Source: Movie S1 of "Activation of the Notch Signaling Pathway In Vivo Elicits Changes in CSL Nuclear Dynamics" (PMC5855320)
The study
The authors use photobleaching recovery and single-molecule tracking in living Drosophila larval salivary glands to measure how Su(H), the fly CSL protein that binds DNA, behaves in nuclei without and with Notch activity.

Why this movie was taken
It is an example of the raw data for single-molecule tracking. A cultured, live salivary gland carries Su(H)::mEOS, a fusion to mEOS3.2, which 405 nm light converts irreversibly from green to red emission. Only a small proportion is converted, so that single red molecules (excited at 561 nm) can be detected as spots, shown here in greyscale. One panel, labelled "Whole nucleus". The printed clock runs from 0 to 1000 msec over 101 frames, so about 10 ms per frame. The caption gives no Notch condition; the related figure concerns glands where Notch is normally off. The methods give a 50 × 50 µm imaged region, but whether the movie shows all of it is not stated.

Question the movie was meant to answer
Can single Su(H) molecules be seen in a live nucleus, and how does each one move over time?

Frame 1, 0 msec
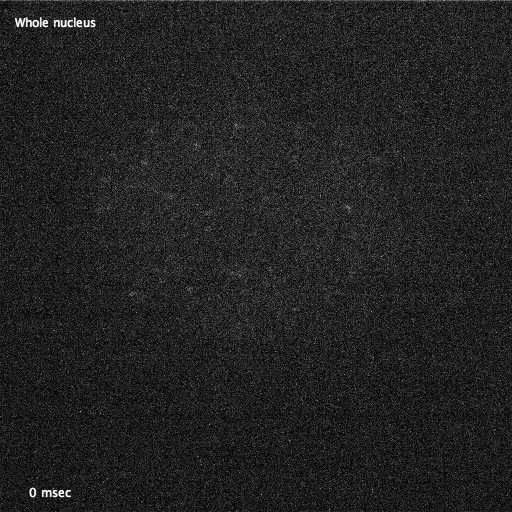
The system is one nucleus of a living larval salivary gland cell, where Su(H) searches the genome for its binding sites. These cells replicate DNA without dividing, so the nucleus is very large and many chromatid copies lie aligned in polytene chromosomes. From other work, Su(H) recognises short motifs in Notch-responsive enhancers. Without Notch activity it can recruit co-repressors through Hairless; when Notch is cleaved, its intracellular domain joins Su(H) with Mastermind to activate transcription. The movie probes how individual Su(H) molecules divide their time between moving through the nucleoplasm and holding onto chromatin. A freely diffusing factor of this kind would typically travel a few tenths of a micrometre in 10 ms, whereas a bound one would barely move.

At the start, only a sparse sample of Su(H)::mEOS is detectable: roughly a dozen faint spots, scattered within a slightly brighter central area that is probably the nucleus. Dark stretches between them need not lack Su(H), because most copies remain unconverted. A few spots are compact, perhaps slow or bound molecules in focus; the fainter, spread-out ones may be moving during the exposure or lie out of focus, and the weakest may be noise. One frame cannot separate bound from mobile Su(H); persistence across the next frames can.

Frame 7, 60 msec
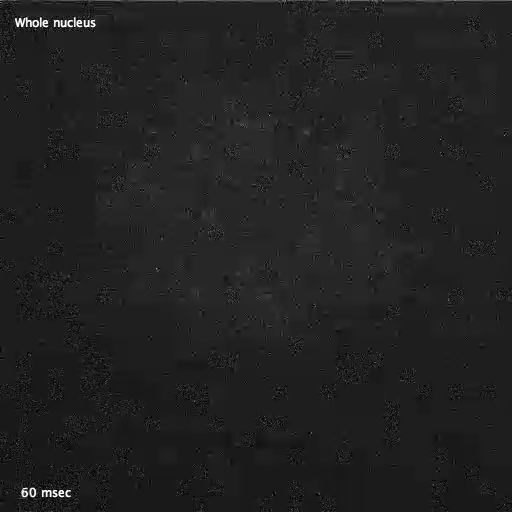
Some Su(H) molecules are probably held on chromatin. One in the lower-central nucleus and one toward the nuclear edge reappear at almost the same place in each frame through 40 msec, brightening and dimming but not wandering, and three in the upper left do the same. Free diffusion should have carried them well away by then, so a bound state, or movement tightly confined with the chromosome, fits better. Forty milliseconds is only a minimum dwell, too short to tell specific from non-specific binding.

Another signal, left of centre, stays nearby but shifts and looks double by 40 msec: perhaps a short hop, or a second molecule beside it. A fainter, more spread-out one is lost after 10 msec, as expected if Su(H) diffuses out of focus, though blinking or bleaching would look the same. In the upper nucleus a new molecule becomes detectable at 30 msec and is still there at 40, by landing on chromatin, entering focus or starting to fluoresce.

Compression makes the 50 msec frame nearly a copy of the one before and smooths the 60 msec frame, so neither persistence nor loss there is fresh evidence.

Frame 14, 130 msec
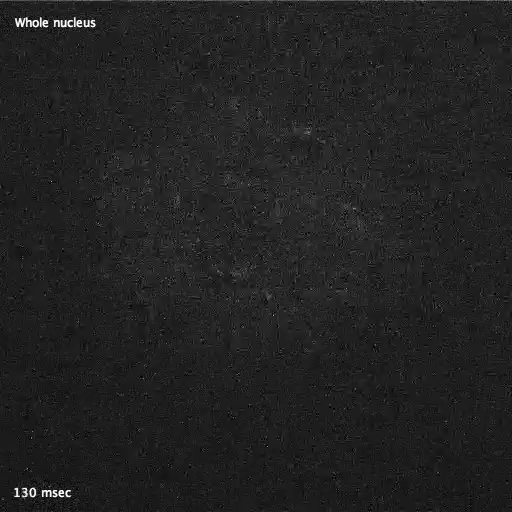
At least one Su(H) molecule now looks chromatin-bound for about a tenth of a second: the one that became detectable in the upper nucleus at 30 msec is still at nearly the same place at 130 msec. Free diffusion would not keep it there, so it is probably held on chromatin. It becomes lopsided or double at 120 msec and stretched by 130 msec, perhaps through small movements with the chromosome, a second molecule nearby or noise.

Other molecules have been lost. Two in the upper left, fixed from the first frame, are no longer clear at 130 msec, through unbinding, bleaching or blinking. The upper molecule's neighbour toward the left weakens and lies slightly off its earlier position by then, which could be movement or a different molecule. Near the left side, another Su(H) is clear by 100 msec, brightest at 110 and stays put while fading. In the lower nucleus one molecule, clear by 110, remains at 130, and the lower-central signal, also in place, now looks like two side by side.

Compression carries older image content forward and hides weak molecules until about 100 msec, so neither apparent arrivals nor persistence before then is firm.

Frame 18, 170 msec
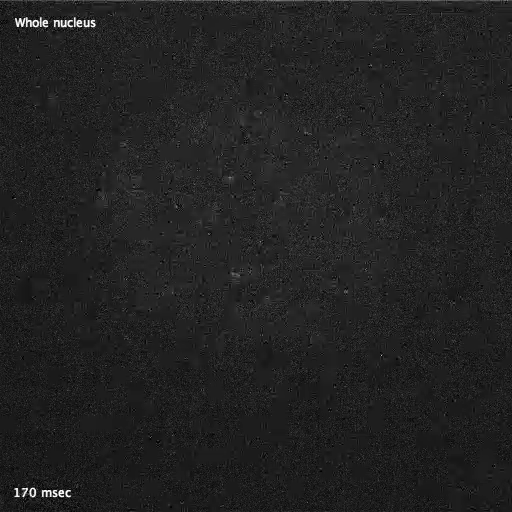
Su(H) molecules continue to stay at fixed places in the nucleus, which strengthens the case for chromatin binding. The upper-nucleus molecule is compact again at 160 msec, a frame compressed independently of those before it, and still detectable at 170, about 140 msec after it first appeared. Its stretched shape at 130 msec therefore did not lead to lasting displacement and was more likely noise, small jitter or a close neighbour than release.

In the lower-central nucleus Su(H) holds its position and resolves at 160 msec into two neighbours, roughly 0.6 µm apart if the picture spans 50 µm, so probably two molecules at nearby sites. Another near the centre keeps its place and becomes nearly twice as bright between 150 and 160. A change of emission or focus, or a second molecule at the same locus, could do this without any movement.

Beside the upper molecule, two fainter signals toward the right keep fixed places up to 160 msec, so they too are more likely held than diffusing. At 170 one is weak and the other not clear, but compression smooths that frame. These dwells remain minimum estimates and cannot identify a specific enhancer.

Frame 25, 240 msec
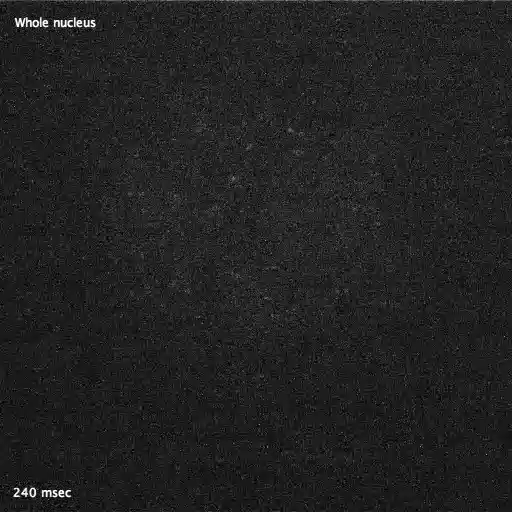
Some Su(H) molecules remain held in place. The lower-central pair stays put from 170 to 230 msec and is dimmer at 240, a further 70 msec of confinement that supports chromatin binding at two neighbouring sites. The molecule near the centre also holds through 210 msec, is barely detectable at 220 and 230, then is clear again at nearly the same position at 240. Blinking or a slight focus change fits best, though rapid rebinding or replacement at that locus remains possible.

In the upper nucleus, Su(H) at the site toward the right looks elongated or double by about 200 msec, its signal is broader and shifted by 220, and at 240 a compact signal lies more than a micrometre farther left. This could be release and a short move along or between chromatin sites. However, a weak signal remains near the original position, so a second molecule nearby, which may itself have moved, fits more simply.

Another Su(H) becomes detectable between the centre and this upper site at about 190 msec and remains nearby until 240, probably a new or newly fluorescent bound molecule.

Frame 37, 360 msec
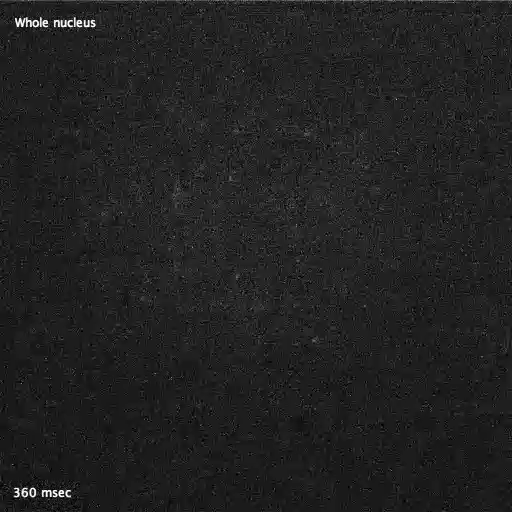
Su(H) now shows both long and short stays in the same nucleus. The molecule near the centre remains within a small area from 240 to 360 msec. Of the lower-central pair, the left member disappears within about a frame after 310 msec, while the right one keeps its place to 360, dimmest around 330 to 340. Abrupt loss of one with its neighbour retained argues against a focus change and fits a single molecule unbinding, bleaching or blinking. If each of the others is a single molecule, chromatin holds it for hundreds of milliseconds, though replacement at the locus cannot be excluded.

Another Su(H), above and left of the central one, switches on fully at 250 msec, stays fixed through 300 and is gone at 310. That all-or-none signal is what one molecule should give, and suggests a brief binding event of about 60 msec, though bleaching or blinking could also end it.

In the upper nucleus, the displaced signal and the original one are visible together from 240 to about 290 msec, so they are probably two molecules. The displaced one then weakens, and the signal seen from 300 to 360 is back at the original site. Fainter molecules near the lower left and lower right edges also keep their places.

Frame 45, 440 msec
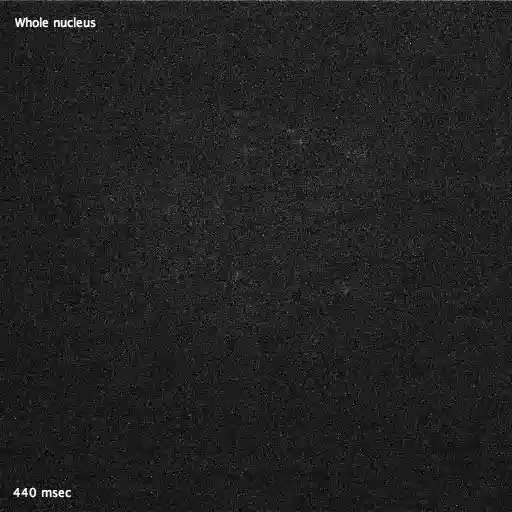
One Su(H) molecule just below the centre of the nucleus gives the clearest evidence for chromatin binding so far. It is the remaining member of the lower-central pair: it stays in place from 360 to 440 msec, brightest around 410, and a signal has been there since the first frame. If it is one molecule, it has been held for more than 400 msec. Keeping its position while its brightness varies fits a bound molecule with fluctuating emission or focus, not free diffusion.

The molecule above it, near the centre, holds on until 420 msec, dims at 430 and is gone at 440, ending about 420 msec of occupancy broken only by dim spells. It roams over a few tenths of a micrometre, more than its neighbour, perhaps because its chromatin is looser or two nearby molecules alternate. One near the left edge is compact and brightest at 380 to 390, then fades. Another, left of centre, appears at about 390 and stays put while weakening to 440. Each loss could be unbinding, bleaching or blinking.

The upper-nucleus signal is still in place at 370 and lost at 380; a signal slightly displaced at 430 and 440 is as likely a different molecule as a rebound one. To the lower right, Su(H) keeps the same place throughout the interval.

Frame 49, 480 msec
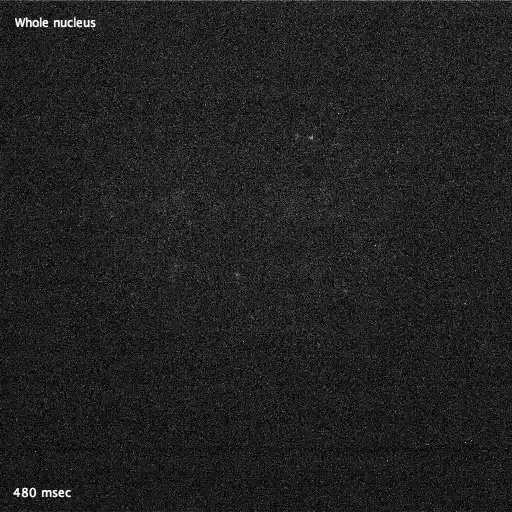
Two Su(H) molecules now sit side by side in the upper nucleus, both probably held on chromatin. The right-hand one goes from barely detectable at 440 msec to full brightness at 450 and keeps its position through 480, while its fainter neighbour shifts only slightly and settles by 470. Two resolved signals in the same frames favour separate molecules, at sites about 1.5 µm apart if the picture spans 50 µm. The right-hand one lies beyond either signal seen here at 440, so it may have just landed or begun to fluoresce, though a fast hop is possible.

The molecule just below the centre stays put through 480, extending its apparent stay to about 480 msec from the first frame, if it is one molecule. Left of centre, the Su(H) that appeared at about 390 is compact at 450 and 460, not detectable at 470 and back at the same place at 480. A one-frame gap suggests blinking by a bound molecule, since a replacement would have to land at the same site within milliseconds. A diffuse signal in the upper right at 440 is gone by 460, as expected for mobile Su(H), but too weak to track.

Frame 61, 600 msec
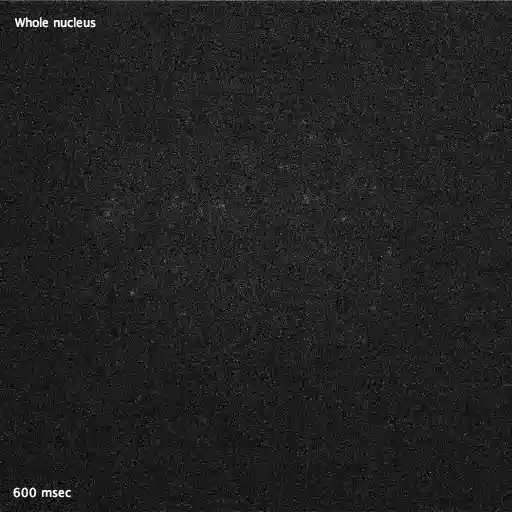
Su(H) ends one long stay and continues another. The molecule just below the centre, in place since the first frame, is clear at 480 msec and gone at 490: a single-step loss after almost half a second. Unbinding or single-step bleaching would look the same. In the upper nucleus, the right-hand member of the pair keeps its position, compact and bright, through 590 msec, about 140 msec since it appeared. At 600 it dims sharply, and one dim frame cannot show whether it has left. Its left neighbour is not clear at 500.

Left of centre, two Su(H) molecules become clear from about 520 msec and recur at nearly the same places through 600, probably bound. The one near the lower left edge, in place since about 200, roughly doubles in brightness from 570 without moving. The lower-right molecule, detectable since about 130, is last clear at 590 and lost at 600, so these two had been held for some 400 msec or more, if each is one molecule.

Two others between the centre and the upper site hold position for 40 to 50 msec around 560 to 580 and then fade, suggesting brief contacts. Below the upper site, a stretched signal at 580 is followed by one slightly displaced at 600, either a moving molecule or two different ones.

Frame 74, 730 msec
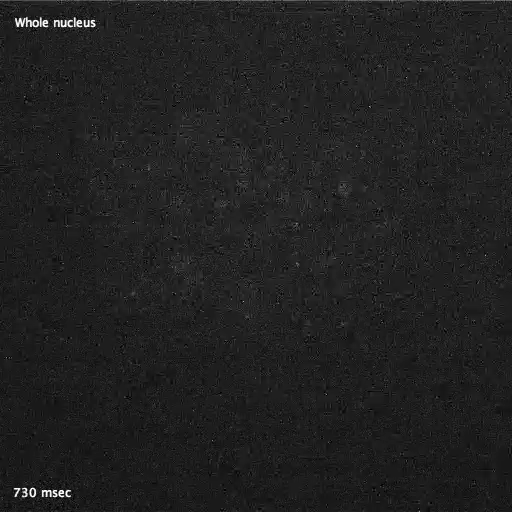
Chromatin holds different Su(H) molecules for very different lengths of time in this interval. In the upper nucleus, the bright right-hand molecule that dimmed at 600 msec is back at full brightness in the same place at 610, stays through 650, weakens and shifts slightly at 660 and is gone at 670. The dip was therefore probably a blink, and the whole stay lasts about 210 msec from 450. Its position varies by only about 0.05 µm, if the picture spans 50 µm, as expected for tight attachment to a chromosome.

The molecule near the lower left edge keeps its position throughout, brighter and fainter by turns, which stretches occupancy there to more than 500 msec since about 200. Left of centre, one of the molecules that appeared at about 520 also stays to 730. Near the right edge, a new Su(H) becomes clear at about 630, holds through 670 and then fades.

The displaced signal below the upper site at 600 recurs in almost the same place at 620 and, more diffusely, at 660, so it probably reflects a bound molecule rather than continued free movement. Farther right, a signal compact at 690 and 710 is broader and slightly displaced by 730, perhaps Su(H) moving and leaving focus, or a second molecule.

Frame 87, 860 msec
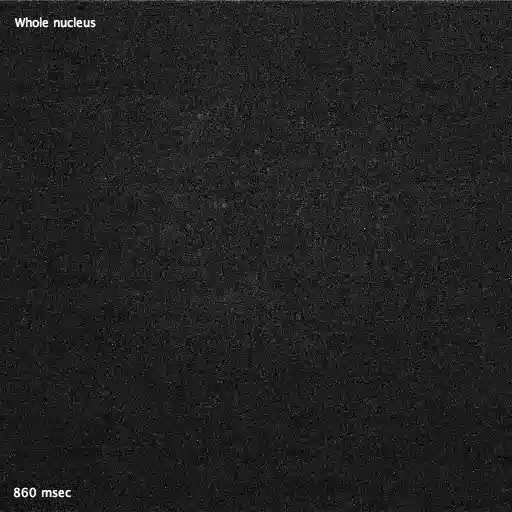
Chromatin probably holds one Su(H) molecule left of centre through this whole interval. It varies in brightness but is detectable in nearly the same place from 730 to 860 msec, with a fainter neighbour resolved at 800. If it is the molecule that appeared at about 510, it has been bound for some 350 msec. A little above and to its right, another Su(H) becomes compact at about 740 and stays fixed to 860.

Near the right edge, Su(H) resolves into three signals, each about a micrometre from the next if the picture spans 50 µm, and all three are distinct at 800. They keep their arrangement without dispersing, suggesting separate molecules bound at nearby sites along the same stretch of chromatin; at least two are still detectable at 850 and 860. The lower-left molecule keeps its place until about 800 and is faint afterwards, which brings apparent occupancy there to about 600 msec.

The broad signal to the right at 730 remains nearby, still diffuse, until 770. This favours a confined molecule out of focus over rapid diffusion. In the upper left, Su(H) becomes detectable at 860, too late to call bound.

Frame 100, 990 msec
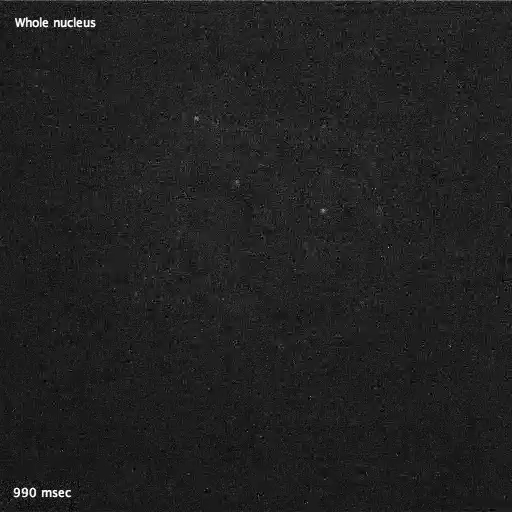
Chromatin probably holds several Su(H) molecules at once as the second ends. The molecule left of centre keeps its position through 960 msec, fades at 970 and is gone at 980. If single, it was bound for about 450 msec since 510 before it unbound, bleached or blinked. Its signal strengthens abruptly at 900 without shifting, so sharper focus or a second molecule joining the same locus is possible.

Su(H) in the upper left, too new to judge at 860, recurs close to that spot from 900 onward and is compact at 990. Around 130 msec of confinement now favours binding. Farther left, another switches on at 900 and fades by 970, a stay of some 60 to 70 msec. To the right of centre, one appears in a single step between 940 and 950 and stays fixed through 990, a dwell that is still running. Between these, the molecule that became compact at about 740 remains in place through 990, some 250 msec in all.

Of the three at the right edge, the middle one is lost at 900 while the outer two remain nearby, as independent molecules should behave.

Fast diffusers remain hard to follow, so these visible dwells over-represent bound Su(H) and do not measure its bound fraction.

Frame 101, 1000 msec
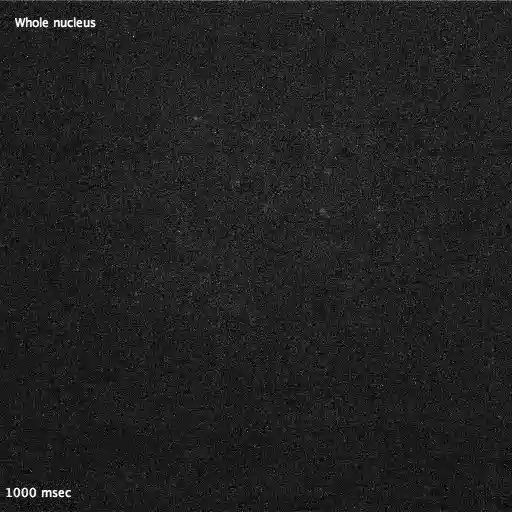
Chromatin probably still holds the same Su(H) molecules as the recording ends. The upper-left one and the one right of centre keep their positions from 990 to 1000 msec, and the one between them is also detectable in place. All three dim together in the noisier last frame, which points to image quality rather than simultaneous release. The right-hand signal is slightly stretched, but one frame cannot show whether Su(H) is starting to move.

Their apparent stays, about 140 msec in the upper left, 260 for the middle one and at least 50 right of centre, are cut off by the end of the movie, so the true dwells may be longer.

Over the second, single Su(H) molecules can be seen, with confinement lasting from tens of milliseconds to more than 400. This fits brief and longer chromatin contacts. The diffuse nuclear signal has meanwhile fallen by about a third, probably because converted mEOS bleaches, so bleaching and blinking must also shorten tracks. Separating specific from non-specific binding, or judging Notch's effect, needs many tracks and a comparison between conditions.

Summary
In this polytene salivary gland nucleus, Su(H) probably alternates between moving through the nucleoplasm and holding onto chromatin. From other work, it binds Notch-responsive enhancers, recruiting co-repressors without Notch activity and activators with it. The movie follows a sparse converted sample, roughly a dozen clear molecules at the start and fewer by the end.

Several sites stayed occupied far longer than free diffusion would allow. One just below the centre held Su(H) from the first frame to 480 msec, one near the centre to about 420, one left of centre from 510 to about 960, one near the lower right edge from 130 to 590 and one near the lower left edge from about 200 to 800. A bright upper-nucleus molecule stayed from 450 to 660. Others stayed only tens of milliseconds, such as 250 to 300 msec. Each loss could be unbinding, bleaching, blinking or defocus. The diffuse nuclear signal fell by about a third over the second, as bleaching would cause.

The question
Largely answered for bound molecules. Compact Su(H) signals can be seen in the live nucleus, and several switch on or off within a frame at similar brightness, as single molecules should. The molecule at 250 to 300 msec is the cleanest case, and the loss just below the centre at 490 and the arrival in the upper nucleus at 450 are similar. The bright upper-nucleus molecule varied in position by only about 0.05 µm over 200 msec, if the picture spans 50 µm, where free diffusion would carry it about a micrometre.

How mobile molecules move is less clear here. Fast ones are blurred or lost, and no long free path could be followed. In the paper's companion movie, one tracked molecule stays at one spot for 690 msec while another wanders widely, so both behaviours can be recorded. Compression carries image content between neighbouring frames, most strongly from 50 to 120 msec. The movie cannot give bound fractions, true dwell times or any Notch effect. Stays of half a second need not be specific: another factor, CREB, left an unrelated sequence in vitro after about 0.4 s on average, against about 5 s for its own site [PMC4454023].

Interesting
First, Su(H) returns to nearly the same places after dark gaps: at the left edge around 350 to 420 and again at 630 to 650 msec, and near the lower left edge at the start and again from about 200. Such returns within about 0.3 µm were several times commoner than for randomly shifted positions, although some may be one track broken by dim spells. Aligned polytene copies may offer clustered sites that molecules revisit, or one bound molecule may blink, since mEOS3.2 blinks over seconds [PMC7536177]. Confidence is low to moderate. Fixed camera noise is unlikely, because spots outside the nucleus hardly ever recur. A labelled target locus, a DNA-binding mutant and a less blinking dye would test this.

Second, Su(H) appears as close neighbours: the lower-central pair until 310 msec, the upper pair around 450 to 480 and three at the right edge around 800. Neighbours within a micrometre were about twice as common as chance, but not clearly so at slightly larger distances. Local clustering of bound molecules or chance could explain it. Confidence is low. Pair-correlation analysis corrected for blinking, with a chromosome marker, would help.

Third, bound-looking molecules differ in how tightly they are held. The bright upper one hardly moved, while the one near the centre roamed over roughly a quarter of a micrometre for 400 msec without escaping. The looser one could sit on flexible chromatin or search locally, or be two molecules alternating. Confidence is low, because weak signals are also located less precisely. Brighter labels and tracks of a histone in the same nucleus could separate these.

